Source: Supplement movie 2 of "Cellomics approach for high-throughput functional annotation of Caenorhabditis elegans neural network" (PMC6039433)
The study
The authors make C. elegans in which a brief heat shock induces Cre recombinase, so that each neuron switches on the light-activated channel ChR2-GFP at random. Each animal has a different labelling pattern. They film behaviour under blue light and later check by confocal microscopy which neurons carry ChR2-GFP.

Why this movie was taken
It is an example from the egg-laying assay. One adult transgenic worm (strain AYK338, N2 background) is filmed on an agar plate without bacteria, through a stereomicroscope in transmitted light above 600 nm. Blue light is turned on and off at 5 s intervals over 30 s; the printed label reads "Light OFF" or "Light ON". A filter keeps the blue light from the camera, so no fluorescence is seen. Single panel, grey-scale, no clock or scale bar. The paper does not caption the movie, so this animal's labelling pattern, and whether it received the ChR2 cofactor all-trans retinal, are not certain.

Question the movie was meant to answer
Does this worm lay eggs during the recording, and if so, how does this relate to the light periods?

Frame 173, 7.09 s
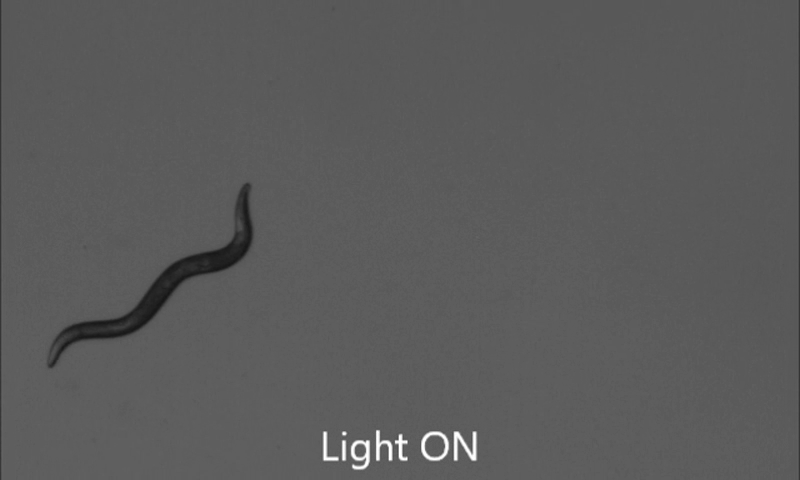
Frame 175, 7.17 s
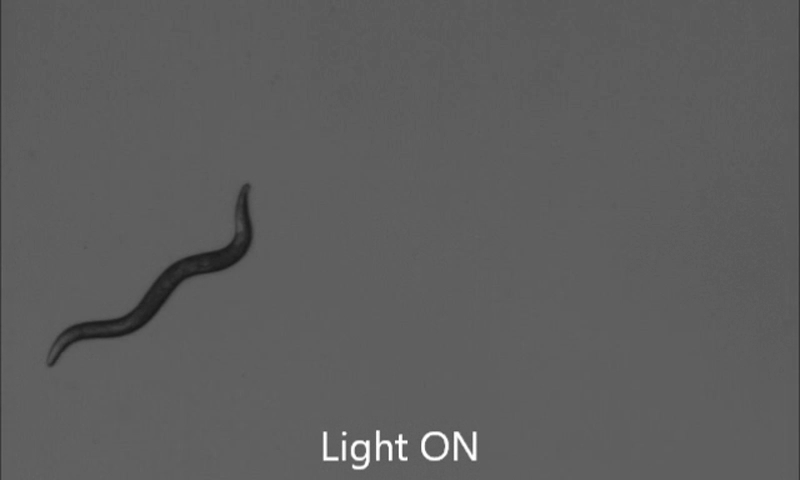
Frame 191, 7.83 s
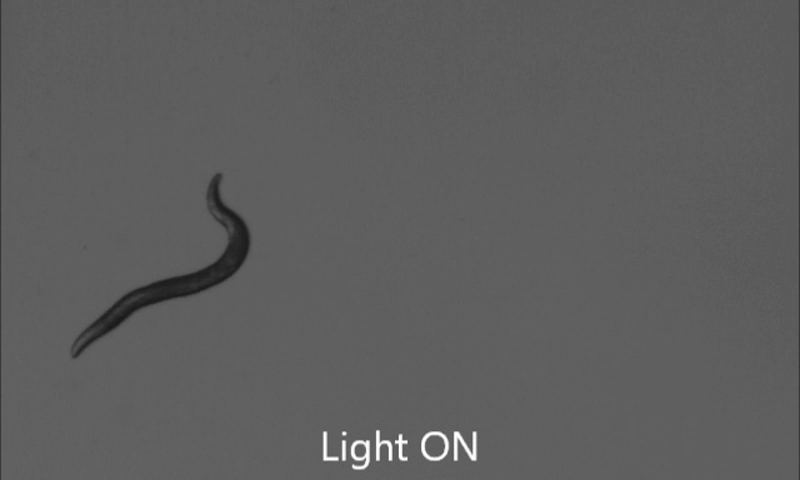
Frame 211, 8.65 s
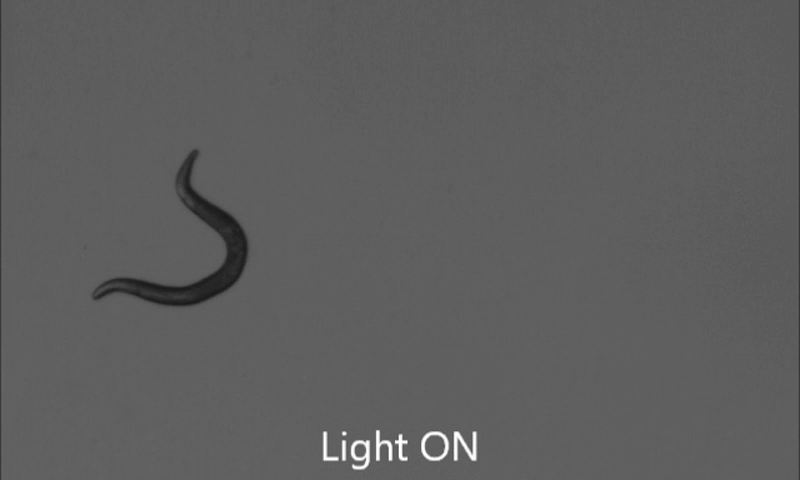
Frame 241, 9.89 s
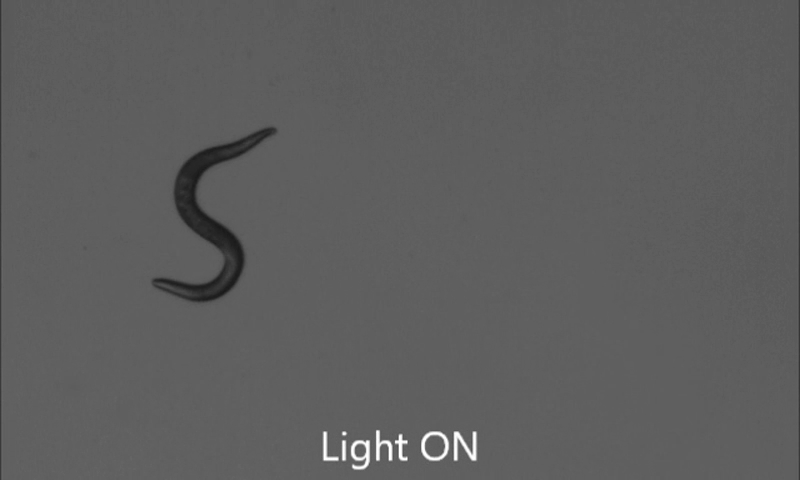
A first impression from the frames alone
Four field-wide brightness steps coincide with all four main forward/backward switches, better than the printed light labels do. Frames: the agar brightens between 7.09 and 7.17 s, dims between 14.92 and 15.00 s, appears to brighten again between 20.69 and 20.77 s, and dims between 27.77 and 27.86 s. The worm starts backing at about 7.2 s, stops at about 15.1 s, starts again at about 20.8 s and stops at about 28.0 s. Each switch follows a step within about 0.2 s, and the sense is always the same: brighter field, reversal; dimmer field, forward crawling or reversal end. My notes treated these steps as imaging effects and the summary concluded that there was no consistent relation to light, because they trusted the labels. The labels seem to be added afterwards: their height shifts slightly between blocks and the label is absent at 20.69 s. Inference: blue light, or long-wavelength agar fluorescence it excites, may leak slightly past the filter, so the steps could mark the true stimulus and the labels could be misaligned. The worm would then be reversing throughout illumination, as expected for ChR2 in the backward circuit or its inputs, or for LITE-1. Against this, the bright phases last about 7.8 and 7.1 s, not 5 s, and thrust fades before both onsets. Auto-exposure, encoding refreshes triggered by movement, lamp changes or a mechanical disturbance could also link the two.

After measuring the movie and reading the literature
Worm's backing follows hidden light, not labels
In one published worm film, a faint brightening of the whole picture, probably leaking blue light, marks when the worm backs up (4 of 4 changes) far better than the printed "Light ON/OFF" labels, which seem to be mistimed.

The decisive tests cannot be run: there is no LED log, raw recording, or film without blue light or retinal. The only other film does not repeat the link to backing (0 of 1). What follows about crawling concerns one worm and four transitions.

A worm that laid no eggs was filmed while blue light was said to alternate every 5 s. Against the printed labels its crawling looks unrelated to light. The picture suggests otherwise. The agar has two brightness levels, with steps at 7.17, 15.00, 20.77 and 27.86 s, some thirty times larger than any other jump. The dark body brightens by as many grey levels as the agar. A change of exposure or gain would scale the worm far less, so this behaves like added light. The clearest speck on the plate did not shift lastingly at any step.

The lower end appears to be the head: it wags more and is paler and blunter. The worm creeps forward at about 12 px/s in the two long dim phases and backs at about 40 px/s in both bright ones. All four main switches come at or within about 0.2 s after a step. Direction agrees with brightness 95% of the time, matched by 2 of 363 time shifts including the true one; with the labels 39%. Three things speak against a clean account: forward thrust fades just before both onsets, though similar near-stops fill a third of dim time; a pause interrupts the second bright phase; and the phases are not 5 s.

In the paper's other film the labels change on the same frames, yet its background brightens at different times. Its two eggs appear at 10.6 and 24.3 s, both in the bright and both under "Light OFF"; chance would give that about 15% of the time. Its slower ramps and an extra hump are unexplained.

The camera filter blocked only below 570 nm, so leak or glow at longer wavelengths is plausible. The likeliest reading is that the veil marks the real stimulus and labels were laid on a nominal clock. The first reader's observation stands; the source of the veil, the causal link, and ChR2 versus the native sensor LITE-1 remain untested. Light-evoked backing itself is well known. The new part is about the record: Fig. 3b presents this animal only as a non-egg-layer, and Fig. 3a plots eggs on the nominal clock, so raw films and light logs deserve rechecking.

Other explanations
1. Auto-exposure or gain, about 3%: dark worm and agar shift by equal grey levels; worm area in view is unchanged before steps 1 and 3. Automatic black level, about 5%: would be additive; some background drift in movie 1 runs opposite to worm area, which favours a small contribution there.
2. Encoder refresh or splice, about 1%: levels hold 6-8 s, return within about 0.1 grey, worm position continuous.
3. Other lamp, room light or operator's shadow, labels right, about 10%: fits irregular durations and movie 1's ramps; against, direction ignores the labels and 2 of 2 eggs fall in labelled OFF.
4. Mechanical jolt at hand switching as cause of the backing, about 6%: fits short onset; against, the clearest speck shows no lasting shift of 1 px or more at 4 of 4 steps, with a 1-px positive control recovered (brief or sub-pixel vibration not excluded), and a jolt does not explain 7-s persistence.
5. Spontaneous reversals coinciding, about 5%: supported by the fading thrust; against, p about 0.006.
If light-driven: ChR2 in backward command neurons or their inputs about 60%, LITE-1 (N2 background) about 30%, other ChR2 cells about 10%. Retinal status is unknown. Movie 1, same strain and assay, was backing before its bright phases and paused or went forward during them; this weakens an obligatory LITE-1 reversal but is one worm.

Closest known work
Nearest: PMC3431400 (opened by passages): 1-s blue pulses on worms with ChR2 in AVA or ASH; Cre-based AVA lines backed in 33-73% of trials, lite-1 background. Same: blue light evokes backing through recombinase-driven ChR2. Differs: known neurons, LITE-1 removed, controlled shutter, short pulses.
PMC12135013 (opened by passages): LITE-1 drives blue-light escape, forward acceleration or reversal according to where light falls. Same: blue light alone can cause reversal. Differs: no ChR2.
PMC6039433 (source, opened): same film, eggs only.
PMC10081309, PMC5142809 (not opened; abstract openings): HSN and locomotion during egg laying.
Left as new: only that background brightness in these two films contradicts the printed labels and, in one of them, predicts the worm's direction. Not found in five searches.

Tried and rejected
Auto-exposure or gain; encoder refresh and splices; lasting stage jolt (a first attempt in a check picked image-edge pixels and was void); illumination map of the step (inconclusive, quantised coding); a constant label delay (best agreement only 0.64); movie 1 jitter (void while the worm covered the patch, later steady except one blip at about 20.3 s, not at a step); backing link in movie 1 (not found).

